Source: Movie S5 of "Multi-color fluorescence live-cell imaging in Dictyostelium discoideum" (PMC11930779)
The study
The authors test newer fluorescent proteins, a HaloTag ligand and dyes, alone and in combination, for live imaging of the social amoeba Dictyostelium discoideum, both as single cells and in its multicellular stages.

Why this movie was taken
It belongs to a test of whether a cellulose dye, conventionally used on fixed samples, can be used on living multicellular bodies. Cellulose is a major component of the extracellular matrix. Cells were developed on agar containing calcofluor white, which can diffuse into the sample; a slug was then imaged. No fluorescent protein is mentioned for this movie, and the strain is not stated. Three panels: brightfield (left), calcofluor white fluorescence in cyan (middle) and what appears to be their merge (right). One frame every 20 s, 181 frames; the printed clock (h:min:s) runs from 00:00:00 to 01:00:00. Scale bar: 10 µm in the movie caption but 100 µm in the related figure; the slug's size suggests 100 µm.

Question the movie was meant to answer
Is calcofluor signal detectable in the live preparation, and if so where and when does it appear relative to the slug?

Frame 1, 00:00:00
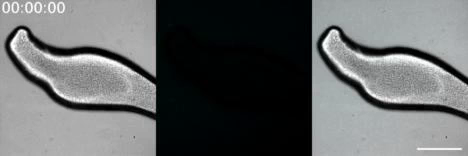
A Dictyostelium slug is a motile body built by starved amoebae that aggregated and now crawl together. Prestalk cells normally occupy the front, with the organising tip leading, and prespore cells fill most of the rest. Individual cells push forward inside a slime sheath of protein and cellulose. The cells secrete this sheath continuously, move through it and leave it behind as a collapsed trail. Cellulose is made by a synthase at the plasma membrane, and later also strengthens the stalk tube and spore coats. Calcofluor binds such β-glucans and fluoresces more strongly once bound, so dye diffusing up from the agar should report where cellulose is accessible.

Here the cells form one cohesive, smooth-edged mass, with a narrow, bent end leading into a swollen body that continues out of view. The narrow end is probably the anterior tip, though a single frame cannot show the direction of travel. The fine interior grain fits tightly packed cells, while the thick dark rim is largely refraction at the curved surface, not the sheath itself. Calcofluor reveals no distinct sheath or trail yet. That does not mean cellulose is absent: the sheath may be too thin, too poorly stained or too dim at this exposure.

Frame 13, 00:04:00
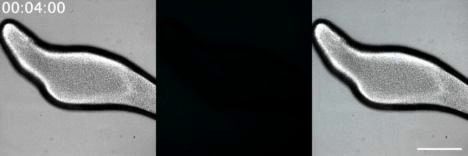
The slug is travelling as a whole, with its narrow end leading, which supports the earlier reading that this is the anterior tip. The tip advances by about 30 µm in four minutes if the bar is 100 µm. The outline of the swollen body barely shifts, yet the cell grain inside it flows headward at about 6 µm/min, not far below the tip's pace. Cells therefore stream through a nearly fixed outline, entering from the narrow rear and leaving into the neck. The anterior also lengthens a little and straightens its initial hook.

Actin and myosin II are known to drive the crawling of slug cells. How the tip guides them is disputed: tip-started cAMP waves were imaged in slugs in one study [PMC6478855], but in another cAMP oscillations faded as slugs began to migrate [PMC6345914]. A sheath that stays put while cells crawl through it would explain the steady outline here, though the sheath itself is not seen.

Calcofluor still outlines neither the tip nor the flanks, so any new sheath made as the tip advances remains undetected.

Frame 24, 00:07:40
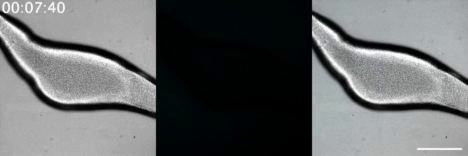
The slug keeps streaming forward, and its tip leaves the field at about 6 minutes, so the anterior is now visible only as a straight neck. The shoulders where the neck widens shift forward by roughly 20 µm if the bar is 100 µm, while the back of the swollen body hardly changes its outline. The cells there are not lagging: the grain moves headward at about 5–6 µm/min from the rear of the body to the shoulders. Body tissue is therefore feeding into the neck as fast as new tissue arrives from behind, although single cells are too fine to follow.

A steady shape around moving cells fits known slug behaviour, in which cells gain traction against sheath and substrate and leave the sheath in place. Whether cAMP waves coordinate the flow cannot be seen here.

Calcofluor still marks no sheath at the moving flanks. The slug is, if anything, slightly darker than its surroundings, probably because the agar holds dim free dye. The tail is out of view, so its trail remains untested.

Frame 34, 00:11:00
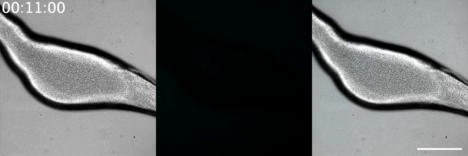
The slug keeps feeding body tissue forward into the neck, while its rear begins to slim. The shoulders creep roughly another 10–15 µm toward the departed tip, taking the 100 µm bar, and the lower one smooths out. The upper flank flattens as its rear part draws inward. The junction between the swollen body and narrower rear hardly moves, yet cells flow headward through it at about 6 µm/min, so the cell mass travels while its outline only slowly reshapes.

From about 9 minutes, fine dark lines appear along the upper rear flank, lying just outside the cell-filled tissue by 11 minutes. They could be slime sheath creasing and lifting as the cells inside pull away, an early step toward the collapsed trail. A folded tissue edge or a film of liquid could look similar, so this is only a candidate.

Calcofluor does not mark these lines. It does show a very faint, short streak within the outline of the front of the body, emerging over about 6–11 minutes. The streak stays in place while cells stream past, so it is probably not their own fluorescence. Matrix fixed to the agar beneath the slug, or stationary sheath over it, is possible.

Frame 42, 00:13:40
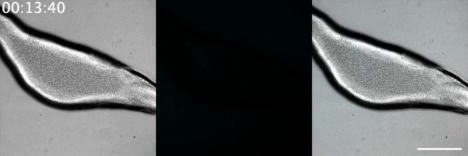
The slug continues to pass its body forward into the neck, and its rear is now visibly thinning. Cells in the body still flow headward at about 7 µm/min. Both shoulders creep another 10–15 µm or so forward, assuming the 100 µm bar, and the notch in the lower one is almost gone, so the swollen body tapers smoothly into the neck. The upper flank flattens and sinks inward, while the lower outline stays nearly in place.

From about 12 minutes, lengthwise streaks develop inside the narrow rear and sharpen by 13:40, joining the dark lines already seen along its upper edge. This suggests that the rear surface, tissue or sheath, is buckling into pleats as the cell mass beneath shrinks. It fits the candidate sheath creasing better than a liquid film alone would, but folds in the tissue remain possible.

Calcofluor still labels neither the pleats nor the flanks, so they cannot yet be identified as cellulose. The faint streak within the front of the body becomes a little clearer, and a small spot starts to show at its headward end. Both keep their place as tissue passes, which favours stationary matrix over stained cells.

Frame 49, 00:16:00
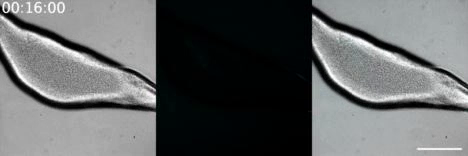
The slug's narrow rear now carries its first calcofluor-positive edge. A very faint short streak emerges at about 15:40 and is clearer at 16:00, along the upper rear flank where the dark creases formed. This strengthens the case that those creases are cellulose-bearing sheath. As the cells withdraw, the slackened sheath probably folds on itself, stacking more bound dye into one line of sight; dye accumulating over time or new cellulose deposition could also contribute. The signal is close to the detection limit, so its persistence will be the test.

Tissue keeps moving forward at about 7 µm/min on the 100 µm bar. The upper flank flattens further, the rear narrows slightly and its pleats shift, while the belly's outline hardly moves. The smooth flanks remain unlabelled, as expected if a single taut sheath layer is too thin to detect.

The earlier faint streak in the front of the body persists, with its small headward spot now distinct. Because it holds still beneath or above moving cells, autofluorescence of those cells or dye within them is unlikely. Sheath material fixed to the agar fits better, though its depth and composition are unknown.

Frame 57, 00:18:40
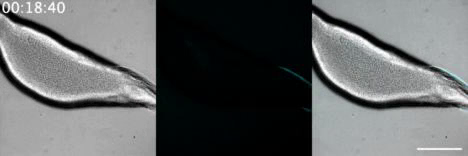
The slug is pulling its cells out of the narrow rear, and what remains at the margins now binds calcofluor clearly. The faint upper streak passes the persistence test: it brightens steadily and lengthens toward the swollen body, becoming a thin arc. A weaker signal becomes clear on the opposite rear margin from about 17 minutes. Both lie at or just outside the receding tissue, where the dark creases multiply, so cellulose-bearing slime sheath is now the best reading of those creases.

The smooth flanks of the body remain unlabelled although they too should be ensheathed. Slackened sheath probably becomes detectable as it folds or is viewed edge-on. The rear sheath is also older and, from other work, thicker, and contact with wet agar may give it more dye. The movie cannot separate these causes or show new synthesis, and the arc's lengthening may partly be dim signal crossing the detection limit.

The upper flank sinks slightly as tissue moves forward. The faint streak in the anterior body stays fixed and hardly strengthens, although the spot at its headward end brightens a little.

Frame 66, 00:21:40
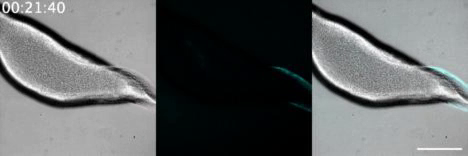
The slug's cells are now separating from their sheath at the rear, and the calcofluor-labelled layer stays behind. The rear tissue contracts from both sides to a thin strand at the edge of view, while the upper arc's outer contour holds nearly still. The arc brightens and broadens inward, into space the tissue has just vacated. The lower signal also strengthens and now stands clear of the tissue margin. This argues against a stained cell layer and supports slime sheath held in place, probably by adhesion to the agar, as the cells slide out.

Both labelled edges also extend toward the body, by roughly 15–30 µm on the 100 µm bar, keeping pace with the point where tissue and sheath part. Detectability therefore tracks detachment, which fits slackening, folding or better dye access more than uniform staining over time. Fresh cellulose synthesis is not needed to explain it, though not excluded. The still-filled flanks remain unlabelled, and the belly now begins to draw in slightly.

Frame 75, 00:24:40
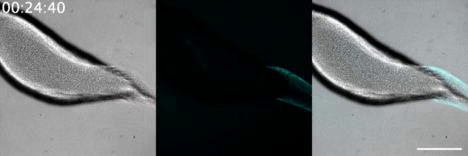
The slug continues to slide out of its rear sheath, leaving a wider sheet of calcofluor-positive material behind. The cell mass now tapers to a short point, with only a thin strand beyond it. The upper labelled layer broadens inward as tissue retreats, while its outer contour barely moves. It is brightest along that edge but also visible across its face, with fine lengthwise pleats. Edge-on viewing alone therefore cannot explain detection: vacated sheath probably gains signal by collapsing into overlapping layers, by better dye access, or both.

The detachment point advances unevenly, with the lower signal reaching about 25–30 µm farther toward the body on the 100 µm bar and the upper about 10 µm. The lower flank is thus catching up as the belly draws in slightly. A fine line has sharpened just inside that unlabelled lower margin, perhaps the next crease before separation, though a tissue fold is possible. The cell-filled flanks remain unlabelled.

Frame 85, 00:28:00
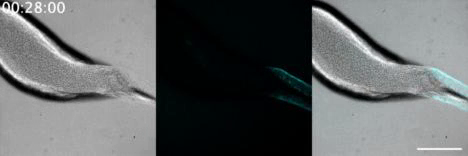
The slug's rear is rounding up inside its loosened sheath while the cells ahead keep streaming forward at about 6 µm/min, taking the 100 µm bar. The rear changes from a tapered point to a blunt end, mostly after about 26 minutes, as grainy tissue spreads sideways into the pleated space below the upper labelled layer. Probably the thin trailing strand no longer pulls the rear into a point, so cohesive cells round up, or lagging cells move in. Thinning and flattening of the rear could also contribute, as its dark refractive rim shortens there. The creased patch at the blunt end may be crumpled sheath over or beneath the cells.

The forward limit of the upper calcofluor signal stalls meanwhile, consistent with detection following detachment. The lower one advances only about 10 µm, as that flank dents inward. Both vacated layers gain some signal, and the upper turns patchy with small bright spots, probably local folds or clumped matrix. Its outer contour drifts inward by only about 2–5 µm, so the sheath stays largely anchored. The filled flanks remain unlabelled, including the suspected lower crease.

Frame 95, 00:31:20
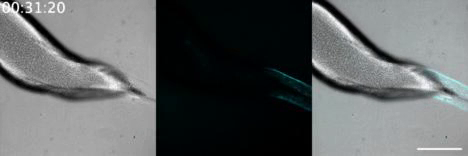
The slug's rear is contracting into a steep-edged wedge, undoing the temporary spread into a blunt end. From about 29:40 the creased patch gives way to a bright, sharply sloping margin, so the cell mass has probably drawn together and thickened there. The trailing strand thins, and the rear point hardly advances although cells in the body ahead still flow headward at about 7 µm/min on the 100 µm bar. The rear is therefore lagging and being drawn out.

Along the lower flank, the suspected crease opens into a grey, faintly striated pocket. Tissue draws inward by roughly 10 µm, while the outer contour holds or bulges slightly. Sheath lifting from the cells, perhaps with liquid filling the gap, is likely; an overhanging tissue fold remains possible. A smaller notch opens on the upper flank near the rear.

Calcofluor marks neither new gap, and its forward limits stay put. If these are detached sheath, detachment alone is insufficient for detection, qualifying my earlier link; collapse, folding or dye access may also be needed. The upper vacated sheath keeps its bright edge, and the part nearest the cells sinks inward by roughly 5–7 µm while the far part hardly moves, so it is settling toward the midline rather than fading.

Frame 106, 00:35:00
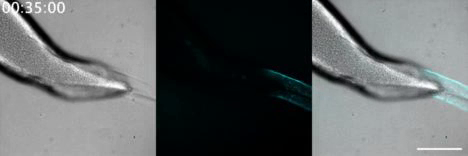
The slug is drawing its rear cells away from both flanks, into a long wedge whose tip stays pinned near where the labelled sheath begins. Tissue continues to move forward while a few trailing cells probably remain attached or confined at that point. The short dark strand behind it shrinks away by 35:00, probably pulled into the cell mass, leaving only a fine thread in the vacated sheath.

The lower pocket clears and loses most of its grain, and the upper notch widens into a similar pale space, while their outer boundaries hold. This favours sheath lifted over liquid-filled gaps rather than an overhanging tissue fold. The lower flank's creases shift forward by roughly 20 µm on the 100 µm bar, and a fine line opens along the upper flank, so separation is probably spreading anteriorly.

Calcofluor still leaves both pockets unlabelled and its forward limits barely move, so detachment alone again looks insufficient. Labelling may require the sheath to collapse or gain better dye access, though weaker cellulose content is possible. The fixed streak in the filled body strengthens modestly without moving. A tiny positive body in the wedge instead creeps headward by about 10 µm, perhaps a matrix scrap or a cell carrying dye.

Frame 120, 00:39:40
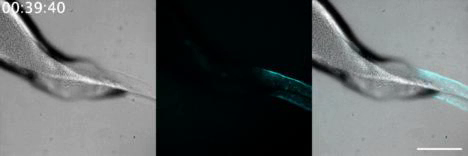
The slug is draining its rear cells forward out of a sheath that stays behind as a baggy, mostly cell-free tube. The wedge narrows into a thin ridge, mainly from about 36:40, and loses its blunt end, now running into the fine thread. Its point still hardly advances while cells farther forward keep moving at several µm per minute, so tissue is being stretched between forward-moving cells and a pinned rear. Contractile tension could help, but it cannot be seen here.

Separation spreads toward the head, as suspected. The lower pocket's forward edge shifts gradually by roughly 30–40 µm on the 100 µm bar, and the slit along the upper flank widens. Both pockets keep their outer bulge while their dark rims soften, fitting thin sheath no longer packed with cells.

Calcofluor's upper limit now creeps forward by about 10–20 µm toward the rear of the upper pocket, while the lower limit barely moves and most of both pockets stays unlabelled. Labelling thus seems to lag detachment, consistent with later collapse or gradual dye access. Two small positive bodies behave differently. One rides headward with the ridge by about 20 µm, roughly at the pace of the cells, so it is probably carried by them; the other lags near the rear and fades. The streak farther forward remains fixed.

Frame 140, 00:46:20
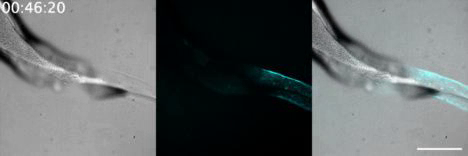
The slug keeps withdrawing from its sheath, and separation now spreads much faster along the upper flank. That pocket opens headward by roughly 70–80 µm on the 100 µm bar and the lower one by about 40–50 µm, while the grainy wedge narrows between them. Its rear becomes a bright, nearly grain-free strand, probably the last few cells or pleated matrix still held at the pinned point.

The lower pocket is also deflating: its outer rim fades and loses its smooth bulge, except for a dark remnant at the rear. A faint, diffuse calcofluor haze appears there from about 43:00 and is clearer by 46:20, minutes after the sheath lifted. This supports labelling that follows detachment, probably as sheath settles onto dye-bearing agar or folds into layers, though dye in trapped fluid or out-of-focus signal could look similar.

The older faint streak now lies largely in the newly opened upper pocket, because the cells have withdrawn from over or under it and left it behind. This makes anchored matrix its best reading and shows that some was stained before the cells left. The rest of that pocket stays unlabelled, and the rear limit creeps forward only slightly. The positive body carried in the ridge slows and comes to rest. The small bright round body in the lower pocket may be a droplet or stranded cell.

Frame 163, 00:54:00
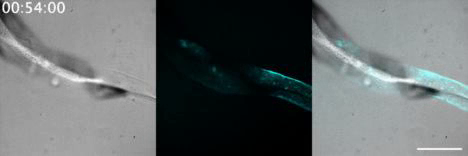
The slug has now nearly emptied this stretch of sheath. Its grainy rear wedge narrows to a slender ridge, while the bright strand behind lengthens headward from the same pinned point. The strand probably contains a few stretched, trailing cells, pleated matrix or both.

Calcofluor now brightens strongly in the upper pocket, well ahead of the old labelled sheath. The growing patch occupies the site of the faint streak and spot that stayed fixed while cells were passing, so already stained matrix is intensifying there. From about 47:40 it becomes clumpy, and its brightest part changes from the middle to the old headward spot, roughly 30 µm away on the 100 µm bar. This is brightening in sequence, following the retreating cells, more than material moving. The pocket's dark outer rim fades beside it, suggesting local deflation. The lower haze strengthens until about 49:00 and then levels off. A bright spot grows beside the ridge where the carried body came to rest.

The darker, apparently still-raised segments between the patches and the old sheath remain largely unlabelled, and the old forward limits barely move. Labelling therefore does not simply spread forward from the rear, as my earlier tracking of a front implied. Local collapse onto dye-bearing agar, with folding, fits better, although focus may contribute and new cellulose synthesis cannot be excluded.

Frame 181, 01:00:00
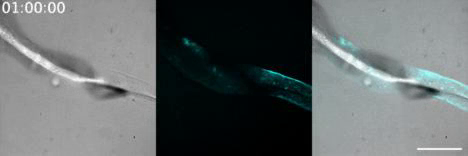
The slug ends the hour still strung through its abandoned sheath, as a thin cord pinned at the same rear point. The last of the wedge narrows where it leaves view, so the cord is now almost uniform in width. Its persistent grain suggests trailing cells remain, stretched or crawling in file, so this stretch is not fully emptied.

The upper calcofluor patch keeps brightening, chiefly at its headward end, where the signal about doubles between 54:00 and 60:00 and slows its rise after 58:00. It draws into a tighter clump while its position barely changes, and the dark rim headward of it softens. The lower haze is steady except for a slight gain farther headward. Both fit vacated sheath settling and crumpling locally; the raised segments stay largely unlabelled and the old sheath holds steady.

Calcofluor is therefore detectable in this live preparation. A very faint fixed streak within the body outline emerged by about 11 minutes, the first labelled edge at about 16 minutes, and strong signal came mainly on matrix left behind the cells. Continuous sheath around cell-filled tissue was never resolved, which does not show it lacks cellulose. Whether folding, dye access or later synthesis dominates remains open.

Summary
A Dictyostelium slug is a cohesive mass of amoebae crawling through a cellulose-containing slime sheath, which it leaves behind as a trail. Here the tip led and left view at about 6 minutes. From the start, cells throughout the body streamed headward at about 6 µm/min (taking the bar as 100 µm) through an outline that changed slowly. The rear then thinned, with dark creases along its margin from about 9 minutes and pleats from 12. Calcofluor marked these creases from about 16 minutes, then brightened and stayed largely in place as cells withdrew, which identifies it best as anchored sheath. From 26 to 31 minutes the rear rounded up, then contracted into a wedge. Pockets, probably lifted sheath, opened along both flanks, mostly unlabelled at first. The lower one gained calcofluor haze from about 43 minutes as it deflated. In the upper one, a faint streak that had stayed fixed beneath or above the passing cells brightened strongly from about 47:40. By 60 minutes only a thin, grainy cord, probably of trailing cells, crossed the field, its rear still pinned near the old sheath.

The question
The movie clearly shows that calcofluor signal is detectable on this live, moving slug. It answers where and when only partly. At 00:00:00 no structure is labelled. By 00:11:00 and 00:13:40 a very faint, stationary streak lies within the outline of the front of the body. The first labelled edge emerges at about 16 minutes at the rear margin. At 00:24:40 and 00:35:00 strong signal marks matrix behind the cells, and by 01:00:00 it also marks patches beside the cord. Strong labelling therefore mainly follows cell withdrawal, with a delay in the pockets, but some matrix was already faintly stained before the cells left. No continuous sheath was resolved around cell-filled tissue. These are times of detection, not of cellulose synthesis, and there is no unstained or cellulose-deficient control. The tip was visible only briefly.

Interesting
First, lifted sheath stays largely dark until its pocket flattens. Collapse, folding or contact with dye-bearing agar may make cellulose detectable. I am fairly confident of the delay, less of its cause. Confocal z-stacks with a second sheath marker, and dye supplied from above, could separate these.

Second, the cell mass stretches into a cord pinned near the old sheath's forward edge. Between about 31 and 40 minutes its rear point hardly advanced while cells farther forward moved at several µm per minute. Trailing cells may adhere there or be confined by collapsed matrix. The pinning is clear, its mechanism a guess. Sparse cell labelling, laser cutting of the cord and adhesion mutants would test it.

Third, the faint streak within the filled body (00:13:40, 00:24:40, 00:35:00) kept its place for half an hour while cells streamed past, and the upper patch later brightened at that same site. It is probably matrix anchored to the agar and already stained, which qualifies the idea that only vacated sheath labels. A small positive body instead rode headward with the cells (00:39:40) before coming to rest, so not all signal is anchored. I am fairly confident that the streak is stationary, less of its depth and composition. Optical sections near the agar, unstained slugs and cellulose-synthase mutants would help.

